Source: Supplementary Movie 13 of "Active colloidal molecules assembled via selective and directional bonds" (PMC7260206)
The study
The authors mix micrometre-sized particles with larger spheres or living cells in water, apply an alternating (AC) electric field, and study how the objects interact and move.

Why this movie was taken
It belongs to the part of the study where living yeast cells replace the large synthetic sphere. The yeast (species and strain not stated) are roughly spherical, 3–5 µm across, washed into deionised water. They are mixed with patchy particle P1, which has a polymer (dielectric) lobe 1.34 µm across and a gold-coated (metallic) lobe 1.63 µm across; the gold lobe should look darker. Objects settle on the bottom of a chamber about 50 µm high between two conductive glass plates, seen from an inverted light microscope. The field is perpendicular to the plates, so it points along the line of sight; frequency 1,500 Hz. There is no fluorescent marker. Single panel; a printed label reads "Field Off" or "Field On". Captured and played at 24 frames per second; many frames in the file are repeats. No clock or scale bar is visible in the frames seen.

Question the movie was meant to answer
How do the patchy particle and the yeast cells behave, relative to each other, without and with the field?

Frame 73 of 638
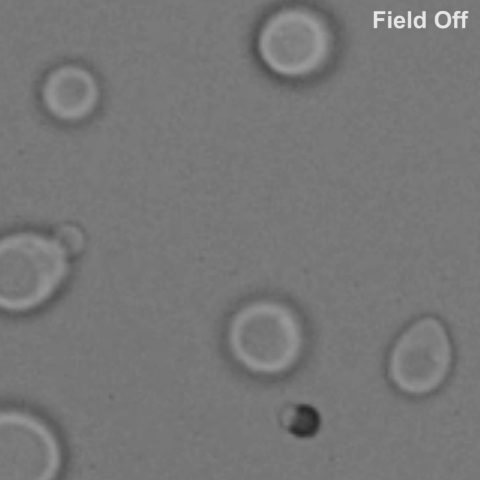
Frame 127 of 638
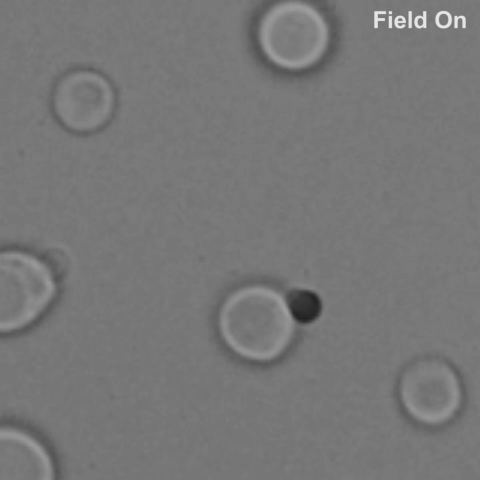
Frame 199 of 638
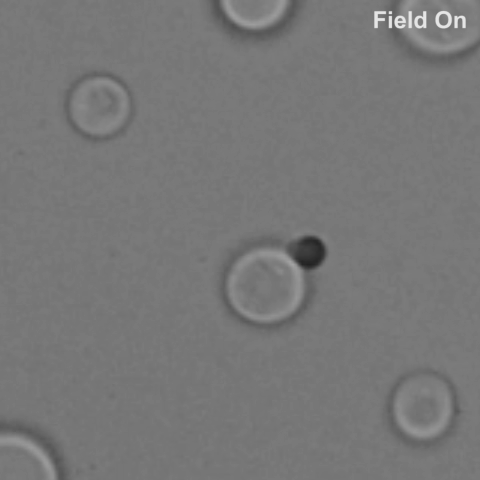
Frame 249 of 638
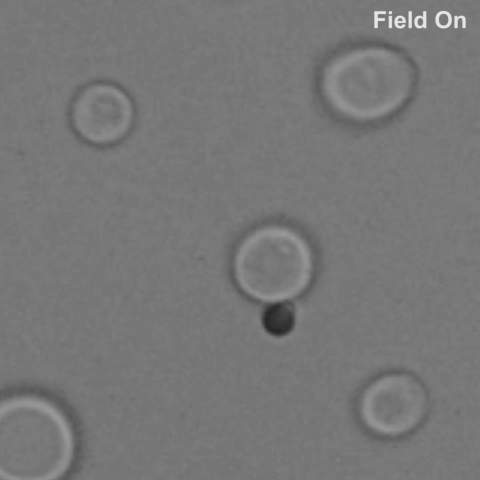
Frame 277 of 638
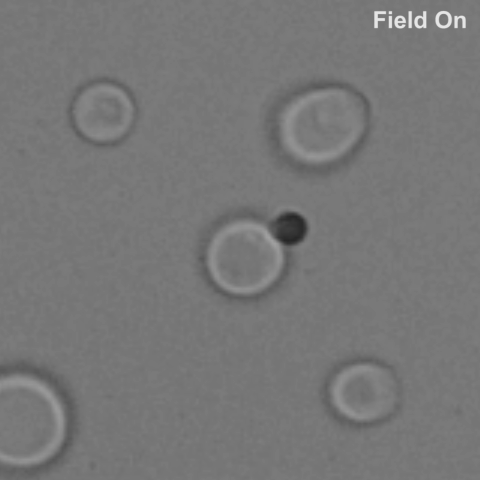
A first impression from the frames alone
The budded yeast travels mother-first with its bud trailing after field onset. Seen: the mother with a small bud hardly shifts between the two field-off frames shown. After onset it leaves the view, moving roughly opposite to the bud and covering about 2.5 µm in about 2.4 s (scaled from the gold lobe). Meanwhile the large yeast near the same edge barely moves and a small round one drifts the other way, so uniform flow is a poor explanation. Inference: mother and bud form a natural asymmetric dimer, and unequal field-driven flows around the two lobes could propel it, much as for synthetic asymmetric dimers. Division stage would then determine passive motility in the field.

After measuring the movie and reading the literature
Some budding yeast glide mother-first in AC field
In one movie at least three budding yeast cells in an alternating electric field moved with the mother in front and the bud behind, as the cell in the original movie did, much as lopsided pairs of plastic beads are known to do; a slower-frequency movie did not clearly repeat it.

First, what is missing. No film varies bud size, voltage or frequency for budded cells, the Movie 15 and 11 cells have no field-off control, and my tracks were chosen by eye. I have no calls left to add blind tracks. The claim is therefore narrow: some budded yeast move mother-first at 1,500 Hz.

A budding yeast is two unequal spheres joined at a neck, and unequal plastic spheres joined that way are known to swim in alternating fields. In Movie 13 the budded cell is nearly still with the field off (0.12 um/s); after onset its neck travels about 3.1 um in 2.7 s, within 10-20 degrees of directly away from the bud. This one cell could not carry the claim. All five tracked cells jump at onset and 8 of 10 pair distances grow, as repelling dipoles would. The hint of more is persistence: the budded cell keeps 1.1 um/s when the others are at 0.05-0.68 um/s, though one of those did not slow steadily.

The stronger test is Movie 15, at the same frequency, where buds point different ways. There 6 of 6 tracks, from at least three cells, moved away from the bud (77 of 77 overlapping steps). Against this, track A also slid sideways, track B shared much of the drift of nearby particles, A and F shared part, C could not be tested, and only D and E clearly moved against their surroundings. In Movie 11 one yeast turned about 156 degrees and its course turned with its appendage (r 0.98), but that lobed appendage may be adhered spheres rather than a bud (inference), and early on tracers moved likewise. Movie 12 at 300 Hz did not repeat it: drift began field-off and later stalled. A pair in Movie 14 at 800 Hz first moved sideways by eye.

Seen: direction locked to the bud axis in the cells counted. Untested: the cause. Unequal field-driven flow is the best guess because the source paper reports cell-forward propulsion by that route for yeast with a bound sphere. Division stage as a switch is untested, and bare yeast move at overlapping speeds.

The source paper shows dumbbell yeast only for particle binding. The nearest paper opened shows a yeast doublet migrating in an in-plane AC field. What remains new is the perpendicular field, the mother-first direction and the turning with the bud: a new case of a known kind.

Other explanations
1) Mutual dipolar repulsion at onset (Movie 13). For: five of five cells jump, 8 of 10 pair distances grow. Against: the budded cell keeps 1.12 um/s while the other four are at 0.05-0.68; a crude sum over visible neighbours points to -105 deg, not 127-159, but is dominated by a clipped cell and ignores off-screen ones. About 30% as the main cause for the Movie 13 cell; about 5-10% for Movies 11 and 15.
2) Local or bulk flow. For: tracks A, B and F partly share the particles' motion; in Movie 11 small tracers move like the cell before frame ~180, (0.9, -0.3) px/frame. Against: tracks D and E; Movie 11 frames 230-270, cell (-0.06, 0.99) vs near objects (-0.55, -0.70). About 15%.
3) Selection: the Movie 15 cells were chosen by eye after their motion had been noticed, and other budded cells in view were not tracked. About 10% that this makes the rule.
4) Attached P4 particles pushing. P4 touch A, B and D in some frames, and pass close to F; E shows none attached and C none for most of its track. About 5%.
5) External body force turning the heavy lobe forward: headings differ between tracks in one movie. About 2%.
6) Chance alignment of the single Movie 13 cell: cannot be excluded from that movie alone.

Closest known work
Nearest: PMC10558450 (2023; opened at passages): asymmetric silica dimers, and other asymmetric particles including brewer's yeast, migrate in a uniform AC field; its Fig. 7 shows a single yeast and a yeast doublet migrating in opposite directions. Dimers usually go larger sphere first, and reverse in some buffers. Same: asymmetry-driven motion of a yeast doublet. Different: in-plane field with motion along the field. What is left as new: field perpendicular to the plate, mother-first direction for at least 3 budded cells in one movie (plus one in Movie 13), and heading that follows the bud axis.
PMC7260206 (source, opened): cell-forward EHD propulsion of yeast-sphere pairs.
PMC8928473 (review, opened at passages): cites Ma et al., PRL 2015, unbalanced EHD flow propelling dimers with frequency-controlled orientation; the PRL was not opened.
PMC8279480 (search result only): propulsion of patchy ellipsoids.

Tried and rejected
Tracks of the edge-clipped mother were replaced by a neck fiducial. The visible-neighbour repulsion sum disagreed with the heading and was not trusted either way. A speed contrast between budded and bare yeast failed: bare cells span 0.6-4.2 px/frame. Movie 12's small-lobed yeast moved away from its lobe with the field off too (774 to 783 px in x, frames 75-100), went on to about frame 200, then made almost no net progress to 375; it is not counted as a repeat. Movie 14's pair was viewed only. Particle drift for track C rests on 3 values and is not used. Searches 25, 26, 32-35, 37 and 40 found no study of mother-first budded yeast in a perpendicular AC field; the search covers only titles and abstracts of open papers.

